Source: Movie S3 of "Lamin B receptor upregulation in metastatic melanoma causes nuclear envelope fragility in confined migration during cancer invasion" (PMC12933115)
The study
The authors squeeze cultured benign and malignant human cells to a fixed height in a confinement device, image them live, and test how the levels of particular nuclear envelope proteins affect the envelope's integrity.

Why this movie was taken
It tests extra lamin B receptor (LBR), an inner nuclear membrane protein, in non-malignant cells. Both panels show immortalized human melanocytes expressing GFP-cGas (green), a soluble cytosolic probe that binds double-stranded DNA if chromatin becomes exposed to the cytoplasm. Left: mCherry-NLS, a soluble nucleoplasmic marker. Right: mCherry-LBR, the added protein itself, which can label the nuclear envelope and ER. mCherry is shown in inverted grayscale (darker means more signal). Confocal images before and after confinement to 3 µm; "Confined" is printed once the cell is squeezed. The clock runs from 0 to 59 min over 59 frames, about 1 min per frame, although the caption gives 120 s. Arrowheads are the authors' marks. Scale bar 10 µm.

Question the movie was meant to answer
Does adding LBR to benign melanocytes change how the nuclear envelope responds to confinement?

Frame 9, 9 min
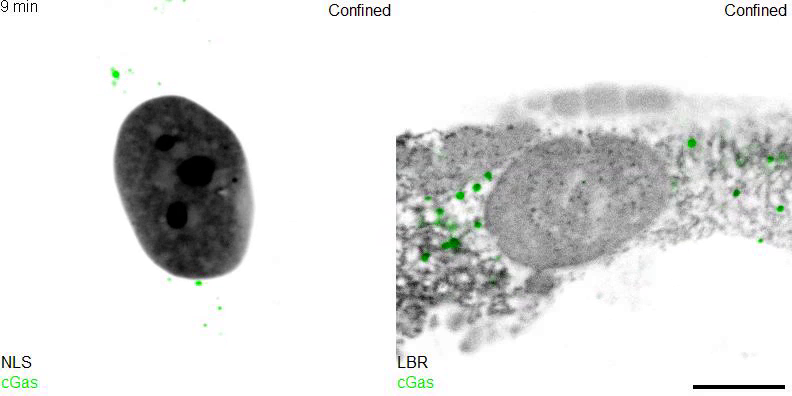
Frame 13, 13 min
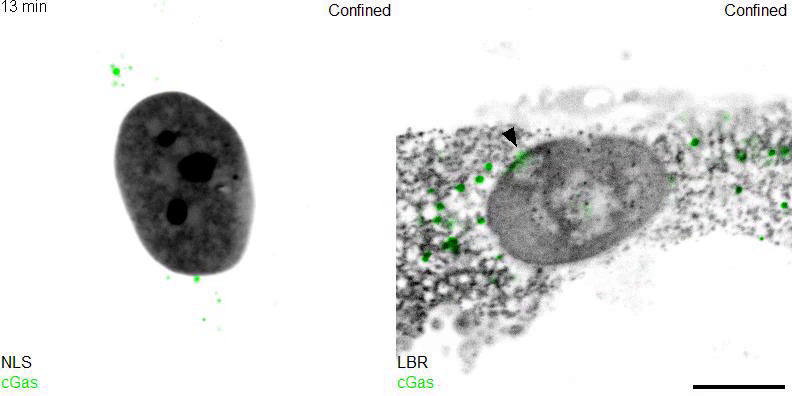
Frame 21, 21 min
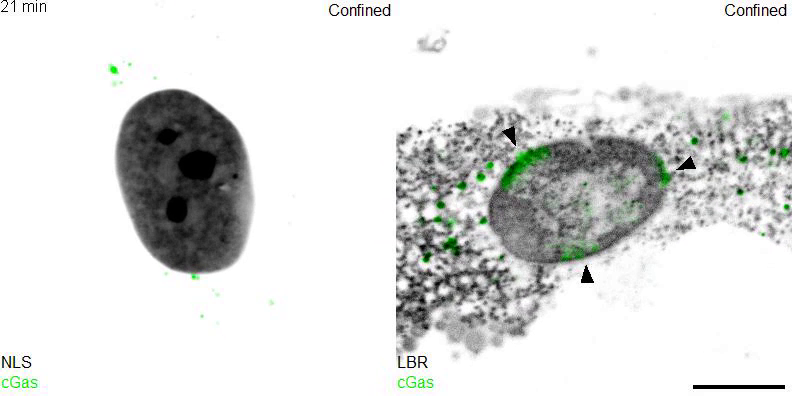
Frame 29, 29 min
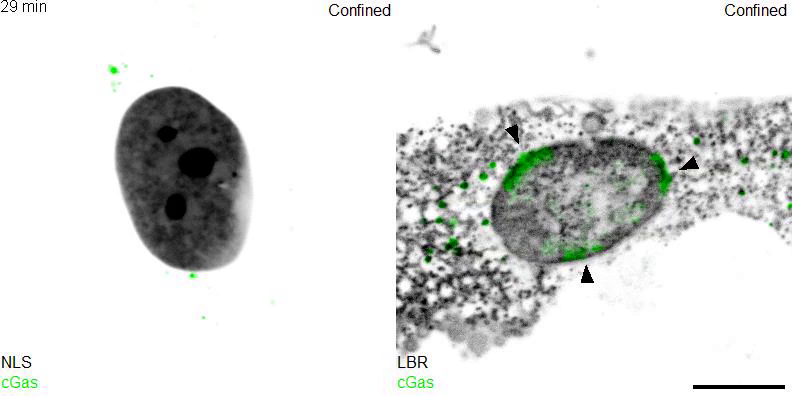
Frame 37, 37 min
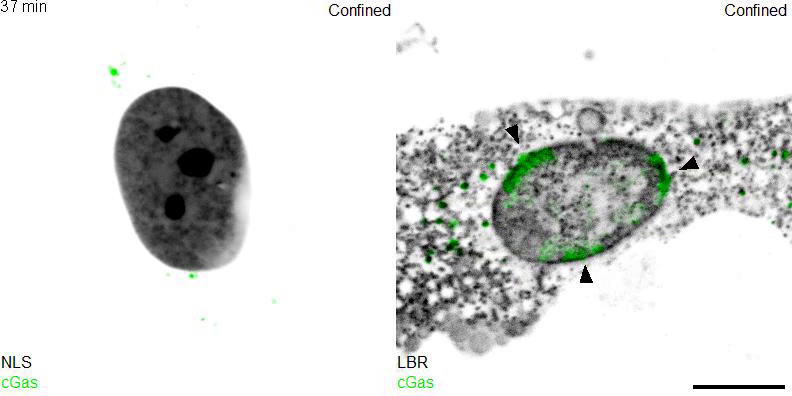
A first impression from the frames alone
LBR clears from the nuclear face as a bounded, growing domain that begins before cGAS is detected. Seen: pale streaks at the centre of the face at 9 min become a sharply bordered LBR-poor area by 13-14 min, next to areas that stay smooth and dense. The border then moves outward until most of the face is mottled, while the rim densifies. The first cGAS patch is seen only at about 11 min, at the edge and not in the clearing. Established: LBR is an inner-membrane protein tethered to lamin B and heterochromatin. Inference: a sharp moving border suggests a cooperative process, such as tethers letting go in sequence, membrane retracting like a dewetting film, or LBR separating into domains, and not random bleaching. If the clearing comes first, loss of LBR or membrane from the flat face could cause rupture instead of following it. A small focal shift could produce the first streaks, but less easily a border that keeps moving in one direction.

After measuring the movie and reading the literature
Squeezed nucleus shows spreading LBR-poor patches
In the one squeezed melanocyte with added lamin B receptor that could be examined, the protein thinned slowly over the middle of the flat nuclear surface before DNA exposure was detected at the edge, but the sharply bordered, spreading patches formed only as or after DNA exposure was detected.

The decisive tests, z-stacks, a second envelope marker and more cells, cannot be run here: this is 1 of 1 LBR-labelled nucleus seen face-on, and none of the three other movies opened shows such a face through time.

A nucleus pressed flat can show its envelope face-on. In this melanocyte LBR does not stay uniform, and the first reader was right that bounded, growing LBR-poor areas form. The order of events needs correcting.

There are two phases. From about frame 4, central streaks fade: LBR relative to areas that later stay dense falls from 0.92 at frame 3 to 0.62 at frame 9, then pauses. The domain does not grow (4.7, 6.2, 4.1 um2 at frames 9-11). cGAS appears at frame 11 at the upper-left rim. Only then does the clearing spread: 7.6 um2 at frame 12, 24 at 14, 38 at 17, levelling at 44-48. A second opening appears at frame 12 under the first cGAS patch. So thinning precedes detected cGAS, but the moving border accompanies or follows it. Per pixel, neither reliably leads (median lag 0).

The loss is local: LBR within the outline falls only 6% from frame 11 to 45, so bleaching does not explain it. Puncta keep their positions (0.53 against -0.02 shifted), which argues against simple refocus. But one plane of a shrinking nucleus cannot exclude local lift-off, and a convex face leaving focus would also clear from centre to edge.

Several measurements weaken the case. Total LBR rises 21% over frames 8-12, unexplained. The core's raw level does not fall after frame 9; retained areas brighten instead, though later-clearing areas do lose raw signal from frame 12. The regions compared were chosen by outcome. The right-edge cGAS patch shows no LBR loss, and central cGAS stays weak.

My best reading, at about 50%, is envelope failure in the plane of the face, with LBR-bearing membrane drawing back. cGAS is enriched in cleared pixels, and Fig. 3J shows it over much of the cleared face. Missing membrane, retraction and cause are untested. The ER turns vesicular over roughly frames 8-12, so a cell-wide injury may lie upstream.

The paper uses this cell for cGAS-positive rupture and does not describe the clearing in what I read; Fig. S3 was not opened. It already proposes INM breakage before ONM rupture from Lap2beta gaps at bleb necks. Spreading rupture is known in starfish oocytes. What is left as new is this face-on, two-phase spread, in one cell.

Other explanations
1. Local lift-off or buckling of the envelope out of one focal plane as the nucleus shrinks (about 25%; strongest for the early streaks). For: single plane; a convex face leaving the plane also clears from centre to rim. Against: puncta in the newly cleared zone keep position (correlation 0.53 frames 10-14; shifted control -0.02); a separate opening coincides with cGAS; in-section total falls little after frame 11. Puncta may be ER below the nucleus, so it is not excluded.
2. LBR separating into domains or losing tethers with membrane intact (about 20%). For: near-constant total after frame 11, dense retained areas, weak central cGAS. Against: cGAS enriched in cleared pixels.
3. Bleaching, whole-field refocus or display scaling as the whole cause (about 5%). Against: local borders, stable total after frame 11, stable puncta. The face brightening at frames 9-12 could include refocus.
Upstream trigger, compatible with any of these and not exclusive: cell-wide membrane injury (calcium, phototoxicity). ER turns vesicular mainly over frames 8-12 as blebs fade and the nucleus shrinks. Cause untested.
Timing caveat: the cGAS display has a zero background and Fig. 3J shows more cGAS than the movie, so entry before frame 11 may be hidden.

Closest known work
Nearest: PMC12933115 (source; opened). Same: local INM breakage before ONM rupture under 3 um confinement, and LBR clusters with LBR-poor gaps. Differs: small gaps at bleb necks or unconfined rims in 1205Lu. Left as new: the two-phase spread of LBR-poor domains over a flat face in one melanocyte.
PMC7028370 (starfish oocytes; opened in passages): membranes reorganise before a spreading wave of rupture; its references list the earlier spreading fenestration work. Differs: meiotic, F-actin driven, unconfined.
PMC5261809 (LBR dynamics; opened in passages): 300-600 nm LBR microdomains in HeLa. Differs: steady state, far smaller.
PMC13352952 (commentary; opened in passages): LBR clusters as focal weakness; no front in what I read.
PMC9617480 (not opened; abstract only): lamin C, BAF and cGAS at laser-induced ruptures.
PMC7132277 (NETosis; a memory lead): not in the open collection, untested.

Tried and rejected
Bleaching as cause: rejected (6% loss of total, frames 11-45). Whole-field refocus as sole cause: not favoured (puncta persist). Fixed per-pixel order of clearing and cGAS: not found; median lag 0 frames, cGAS after in 49% and before in 43%, and the lag runs from -1 to +3 with threshold. LBR loss at every cGAS patch: rejected, right-edge patch shows none. Repeat in S5: untestable. Nuclear blebs at the patches: none seen. Searches for an LBR clearing front in rupture or cell death returned no match in titles and openings.

